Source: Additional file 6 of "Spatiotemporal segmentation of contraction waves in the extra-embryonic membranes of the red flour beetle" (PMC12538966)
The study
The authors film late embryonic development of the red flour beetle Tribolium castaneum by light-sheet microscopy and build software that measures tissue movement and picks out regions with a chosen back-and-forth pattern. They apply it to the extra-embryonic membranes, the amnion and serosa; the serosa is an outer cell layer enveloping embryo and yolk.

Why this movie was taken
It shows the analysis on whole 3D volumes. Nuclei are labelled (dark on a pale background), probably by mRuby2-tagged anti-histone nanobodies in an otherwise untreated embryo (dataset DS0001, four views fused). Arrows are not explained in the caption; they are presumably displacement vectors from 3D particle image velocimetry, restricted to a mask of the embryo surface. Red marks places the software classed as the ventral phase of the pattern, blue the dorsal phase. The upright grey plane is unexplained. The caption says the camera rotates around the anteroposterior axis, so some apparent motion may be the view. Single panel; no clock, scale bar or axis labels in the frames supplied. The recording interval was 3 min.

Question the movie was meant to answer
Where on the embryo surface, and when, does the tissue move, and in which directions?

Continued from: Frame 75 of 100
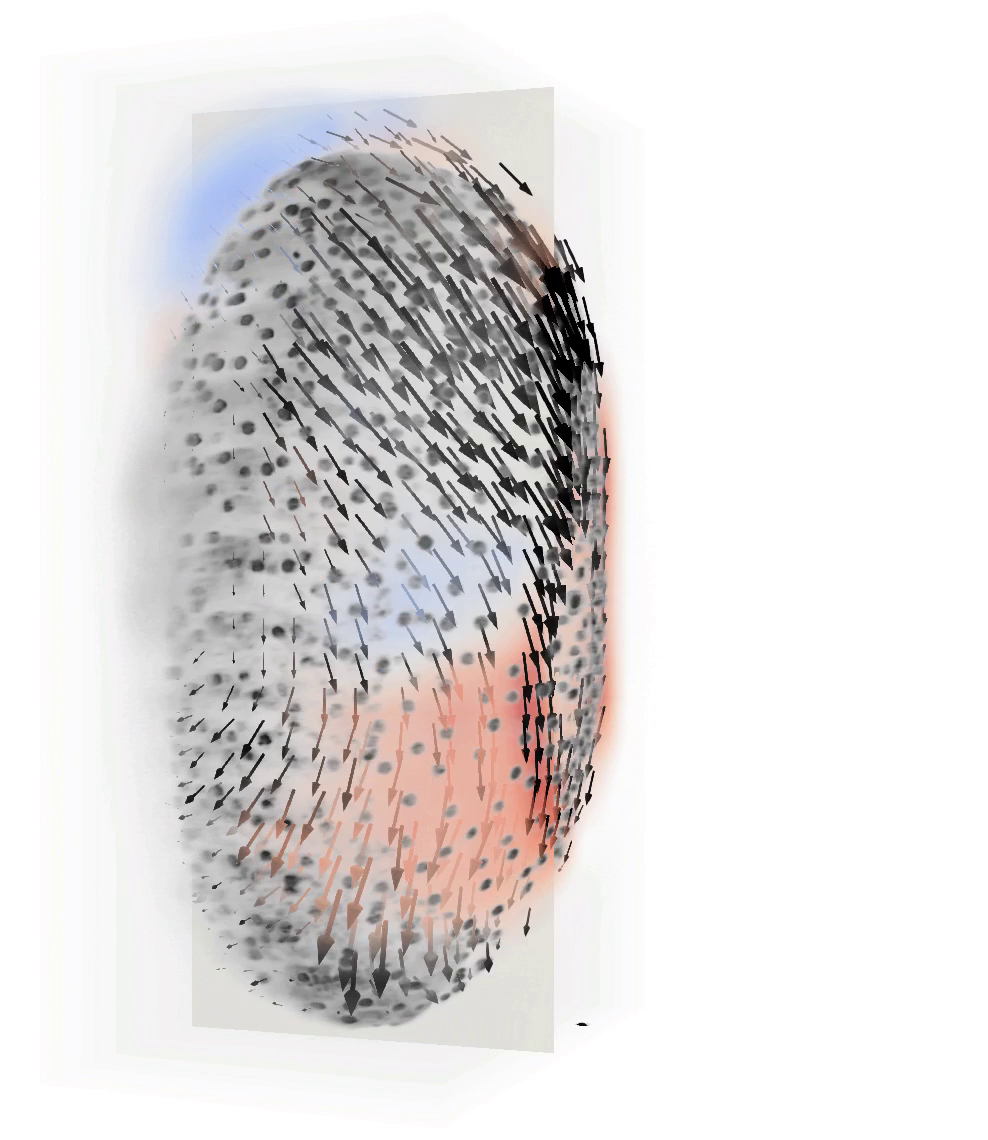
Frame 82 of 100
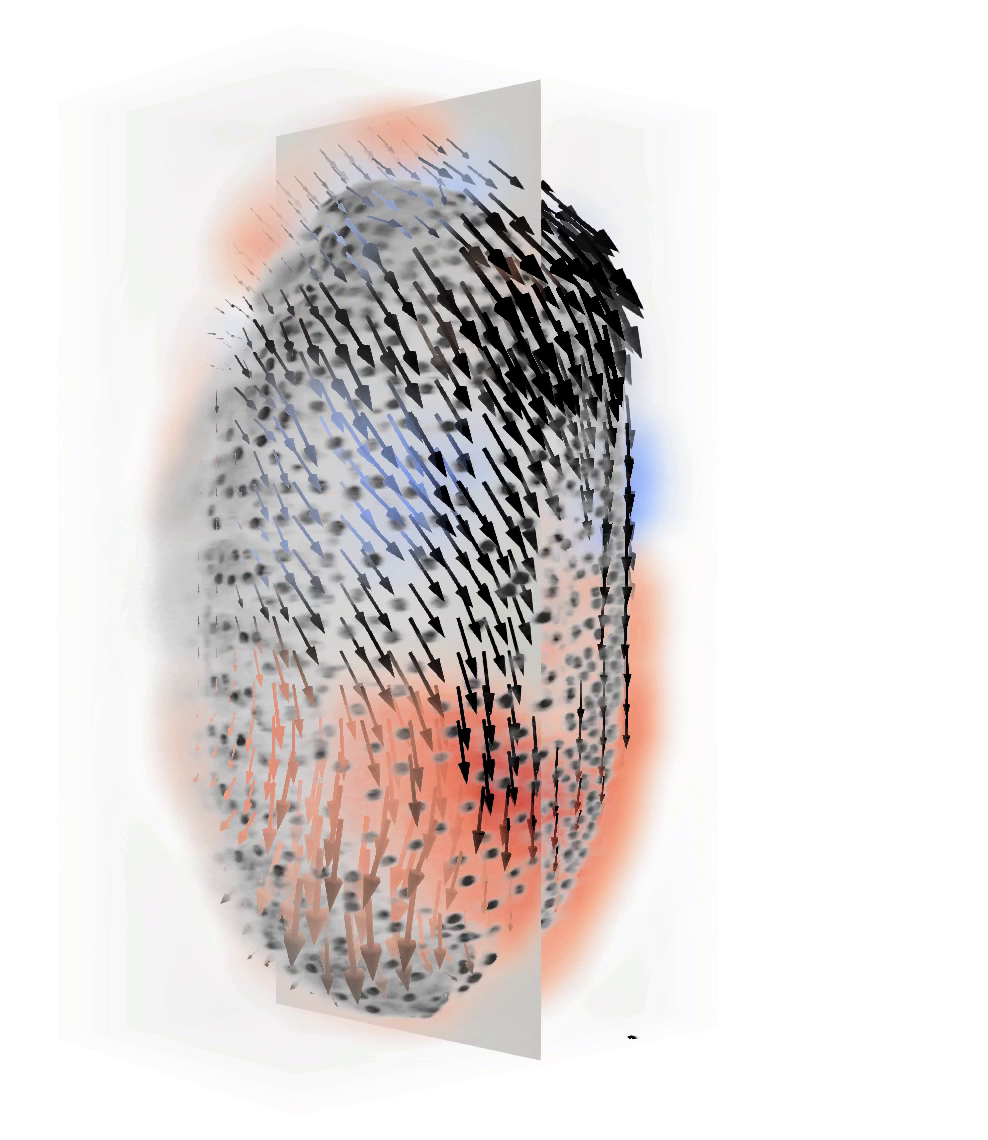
The anterior membranes are now being gathered toward the back and tail in steps, in time with the oscillation, as a closed cover tightening over the head. The anterior surge peaks just as the posterior flips from its ventral stroke to a dorsal return. Both then slow, the posterior fading over several samples as in earlier cycles. The anterior flank and head cap next slip weakly back toward the belly, so the sheet does recoil a little. Movement then turns tailward, the posterior starts another ventral-tailward stroke, and the anterior again surges dorsally, with the largest vectors on its dorsal shoulder.

The recoil is much smaller than the surges: the front of the embryo has drawn back about 13 µm further, leaving a step between head and trunk, and nuclei crowd over the anterior cap, more than the modest camera turn explains. The space between the cover and the ventral head closes, so the membranes seem pressed onto the head and probably squeeze it. Nuclei still cap the head tip and no opening shows, so serosal contraction is probably loading a still-closed sheet, with each stroke possibly adding tension. Nuclei cannot show whether the amnion beneath has already torn, and vectors outside the shrunken head remain unreliable.

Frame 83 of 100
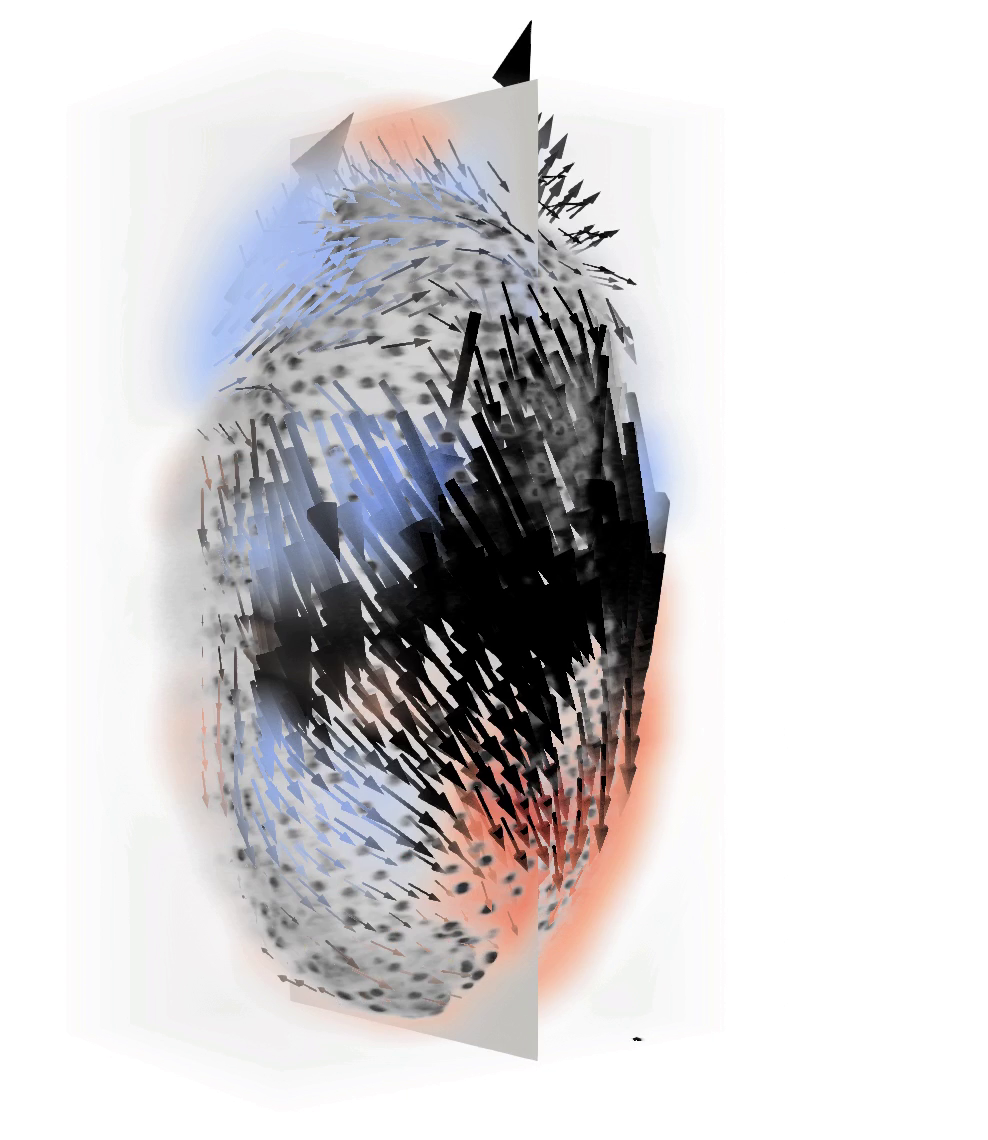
The membrane withdrawal abruptly accelerates: in one sampling step the trunk sheet is hauled tailward and dorsally by far the largest displacement so far. The peak has moved from the anterior shoulder to mid-trunk, while tissue over the head moves much less and turns dorsally, partly headward. So sharp a boundary suggests that the sheet is giving way at the front and shortening under its own tension. In the companion projections of this embryo a small tag of tissue now juts from the ventral side of the head tip, which was smooth one step ago, while nuclei still cover the head and dorsal anterior trunk. This probably marks the first opening, and it lies in the anterior-ventral region where other work finds that rupture begins (PMC4786423). A crowded patch of nuclei on the dorsal anterior trunk is therefore probably compacted serosa rather than newly exposed tissue.

The posterior pole hardly moves, so the sheet should be compressing between mid-trunk and tail. The posterior flank flips from ventral to dorsal phase while its dorsal side stays ventral, again pairing an anterior surge with a posterior switch. Exact displacements are doubtful, since rapid tissue change can defeat the tracking, as the stray vectors around the head suggest. No free edge is resolved yet.

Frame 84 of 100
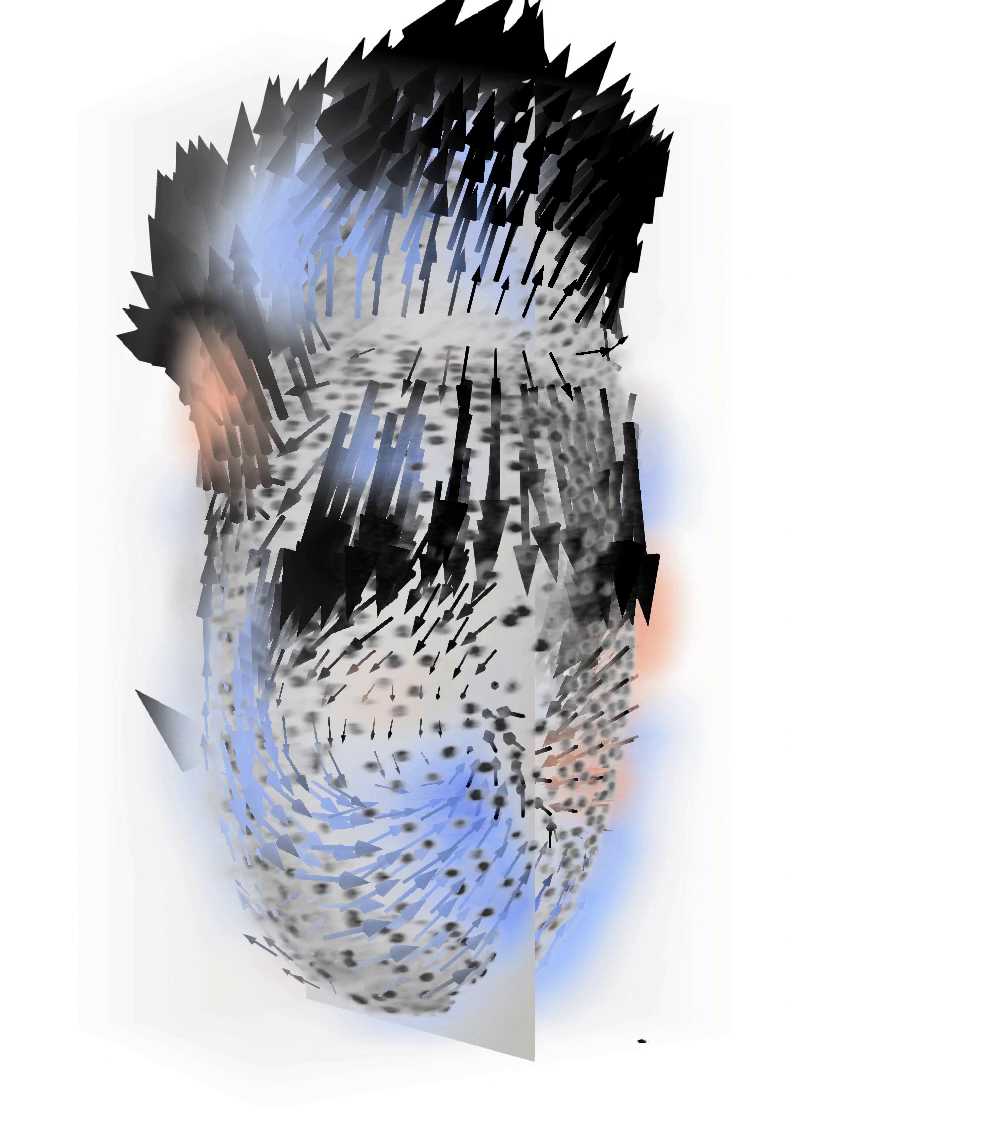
The envelope is now parting around a transverse groove behind the head. The trunk sheet still moves tailward, though less violently than in the last step, while vectors in front of the groove reverse and point strongly headward, including along the ventral flank. The head end has broadened and sprung about 26 µm toward its pole since the last step, undoing most of its earlier retreat, as expected if the membranes that pressed on it have given way. Many vectors overshoot visible tissue, so their lengths are not trustworthy. Transversely flattened nuclei crowd behind the groove, as if the sheet were gathered into a ring, though its tilted surface could exaggerate this.

The posterior answers at once: its flank switches mostly to the dorsal phase and swings dorsally and headward. The sheet is therefore converging on the posterior trunk from both ends, as expected if a contracting serosa is drawing up dorsally, though elastic rebound could contribute. The crowded, ring-textured tissue persists along the dorsal flank. Nuclei still reach across the groove in places, while in the companion projections one side already ends in a margin with a nucleus-poor strip in front, so the opening is advancing unevenly around the body.

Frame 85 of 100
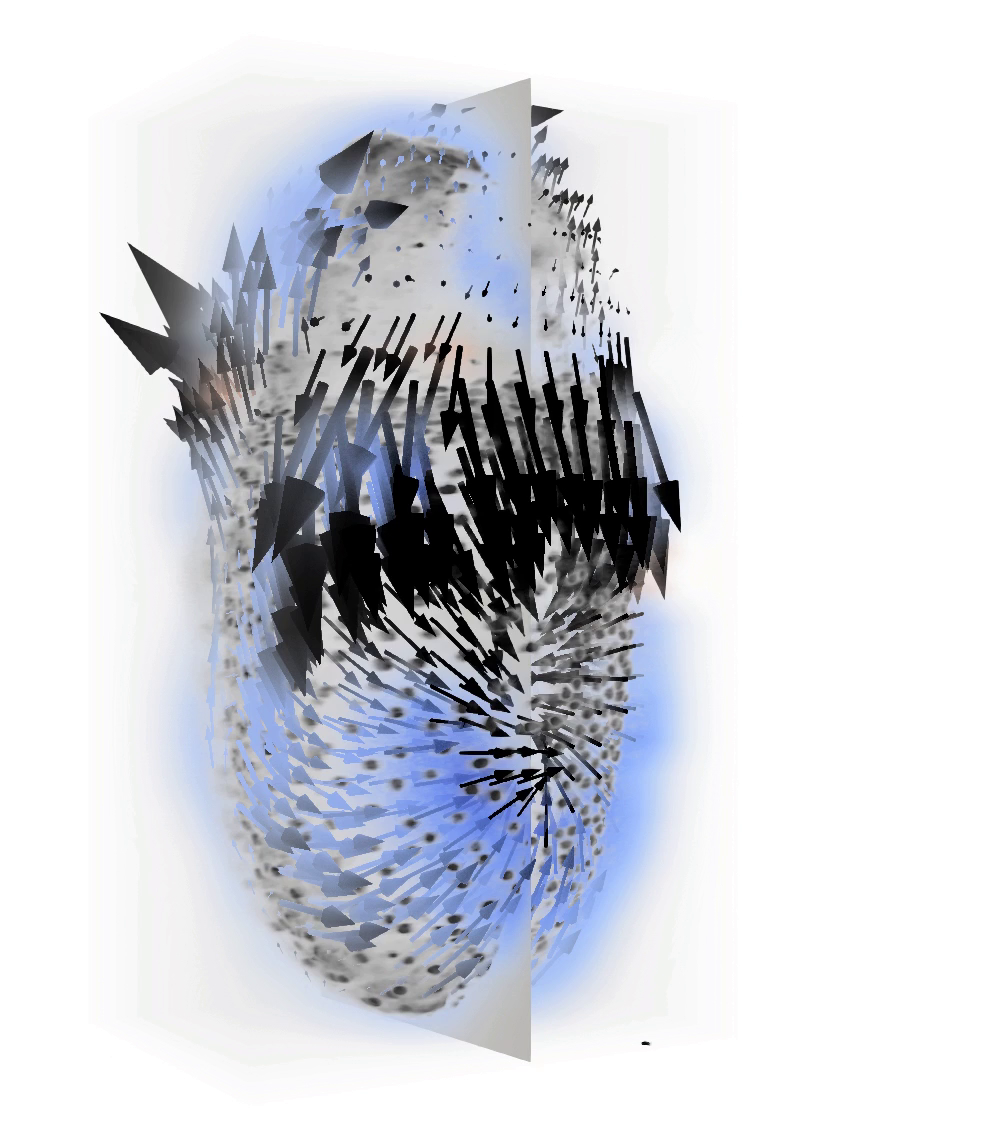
The serosa now contracts toward a single focus on the dorsal posterior trunk. Vectors run tailward from the anterior sheet, dorsally from the flank and headward from the posterior, meeting almost radially, which whole-egg movement cannot produce. The posterior flank stays in the dorsal phase, which spreads around the dorsal side, so this return stroke has become part of the gathering. In other work on Tribolium, the withdrawing serosa condenses dorsally before it sinks into the yolk; this is probably the approach to that stage.

The head has nearly stopped, so its headward lurch was brief, while the crowded nuclei behind the groove and the ring-textured patch have both moved tailward, their front by about 25 µm. The surface they left is smooth, with few nuclei, and fine-textured tissue, probably embryonic, shows at the head tip. In the companion projections the head is bare and its back is separated from a crowded margin by a nucleus-poor gap, so the anterior cover has opened and is retreating as a free edge. Ventrolateral tissue near the groove still moves headward, so withdrawal is uneven around the body.

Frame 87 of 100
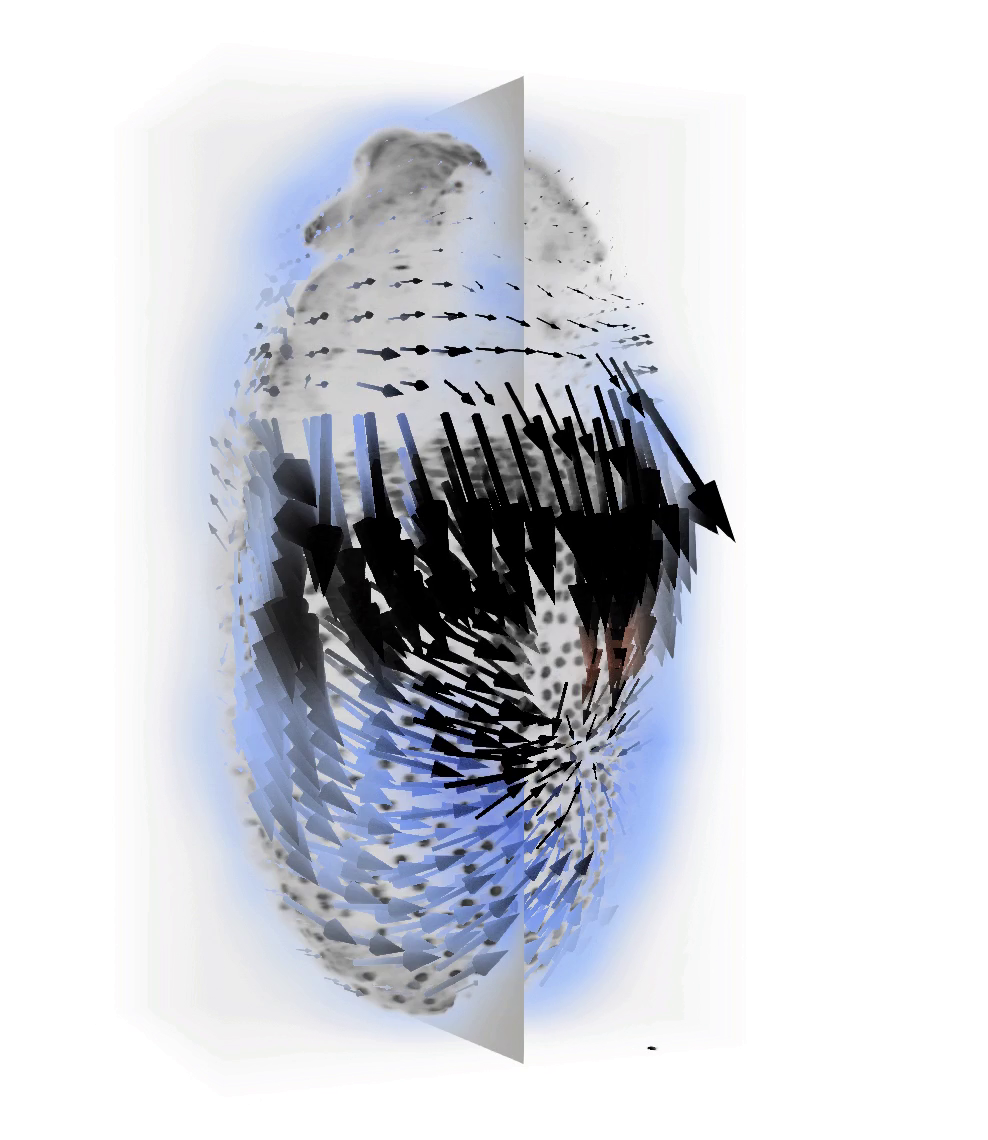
The serosa is withdrawing steadily and uncovering the anterior trunk, its trailing edge now marked by a band of crowded, flattened nuclei that retreats tailward by about 15 µm at each step. The surface left in front is smooth and nearly nucleus-free, perhaps yolk under thin amnion, and the head stands out as a lobed, fine-textured outline, probably bare embryo. The exposed dorsal region barely moves tailward; its short vectors run toward the back instead. This sharp change in motion at the band fits separation of the retreating serosa from the tissue ahead.

The flank, which lagged and partly moved headward, now joins the tailward and dorsal haul, and vectors lengthen toward the posterior. They still converge on the dorsal posterior focus, where round nuclei remain distinct, so the sheet has not visibly folded inward. The posterior holds the dorsal phase without recoil, as expected of sustained contraction. Ventral-phase patches beside the focus probably reflect converging direction rather than a new stroke.

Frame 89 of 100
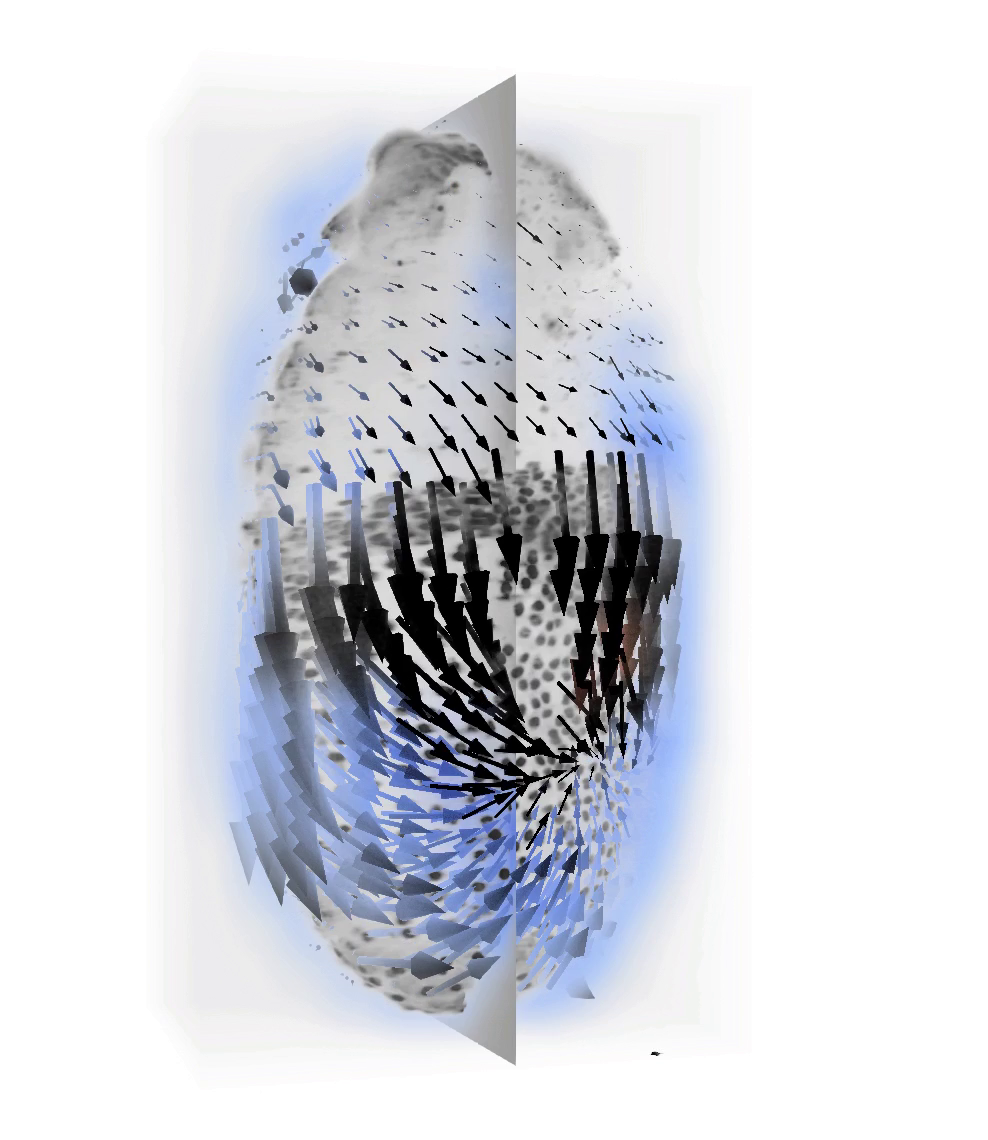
The serosa keeps contracting toward the dorsal posterior, and its anterior edge advances on the focus faster than the focus itself shifts, so the sheet between them is being compressed. The crowded edge band retreats tailward again, and it now slants, lying farther tailward on the flank than over the back. The flank has therefore overtaken the dorsal side, as expected if the sheet is collecting dorsally. Nuclei are transversely flattened along the flank part of the band but rounder dorsally, which suggests circumferential tension combined with shortening along the body axis, although surface tilt contributes.

Mid-trunk vectors are somewhat shorter, so the haul may be slowing, while strong tailward motion has spread along the posterior ventrolateral flank. The exposed surface, which previously moved mainly dorsally, now drifts dorsally and tailward, fastest near the band. That weakens my case for complete separation: thin amnion may still be attached and dragged behind, though tracking could smear some motion across the edge. Round nuclei persist near the focus, without visible infolding.

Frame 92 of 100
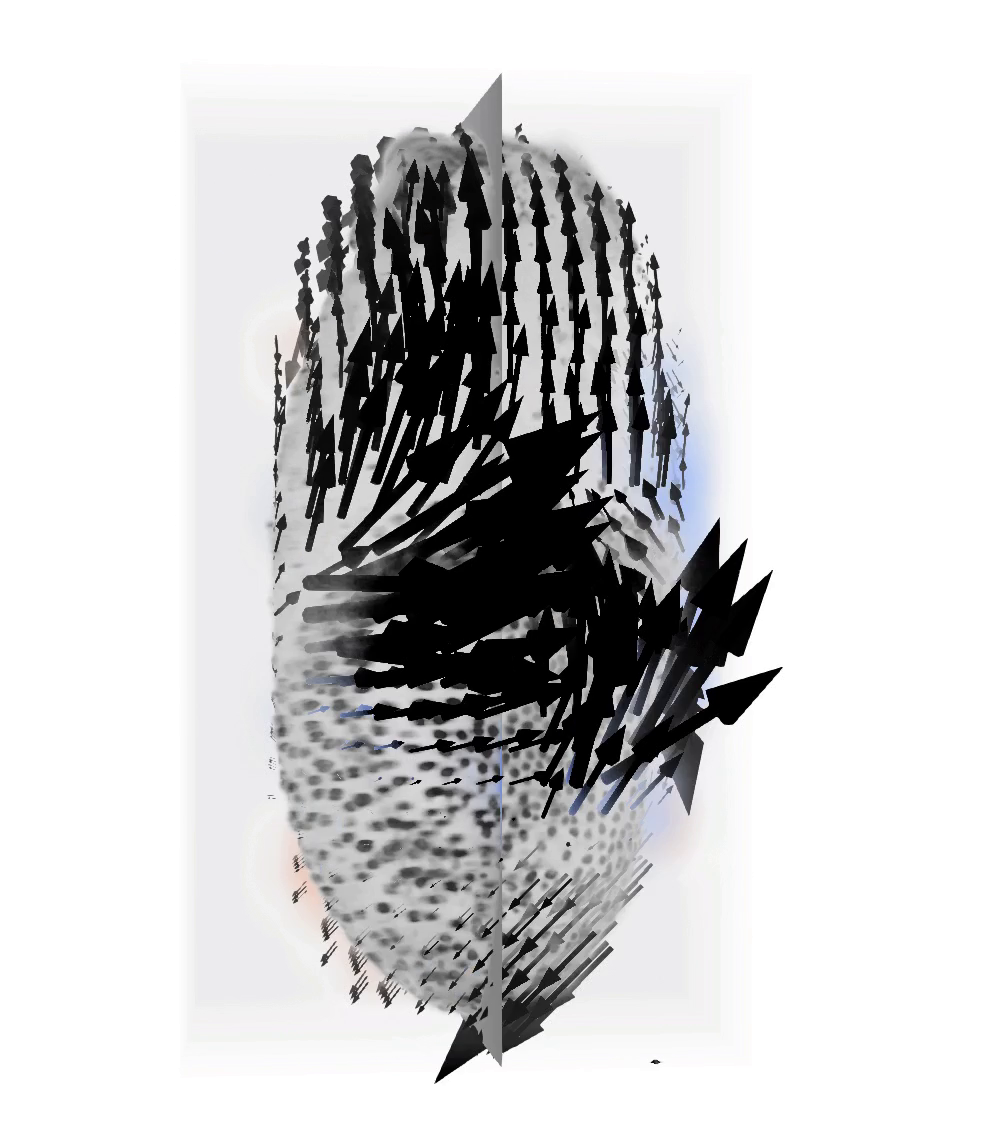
The serosa keeps hauling back over the first steps: its crowded edge band creeps tailward, and vectors still converge on the dorsal posterior focus while becoming disordered and partly end-on around the posterior. Then, in one sampling step, the mechanical state changes abruptly. Exposed anterior tissue reverses and moves headward, mid-trunk tissue sweeps dorsally around the body with the largest vectors, and the posterior pole moves weakly to strongly tailward.

The lobed head now sits in a smoother, rounded outline, while the posterior carries many closely spaced nuclei in place of the sparser ones before. This would fit sudden release of tension, with the embryo springing forward while the serosa collapses into a compact dorsal sheet, but embryo or egg rotation could also bring different tissue into view. A pure roll would not send the two ends opposite ways. Vectors overshoot the tissue, so their lengths are doubtful. The broad dorsal phase disappears, ending the sustained gathering pattern; infolding is not visible.

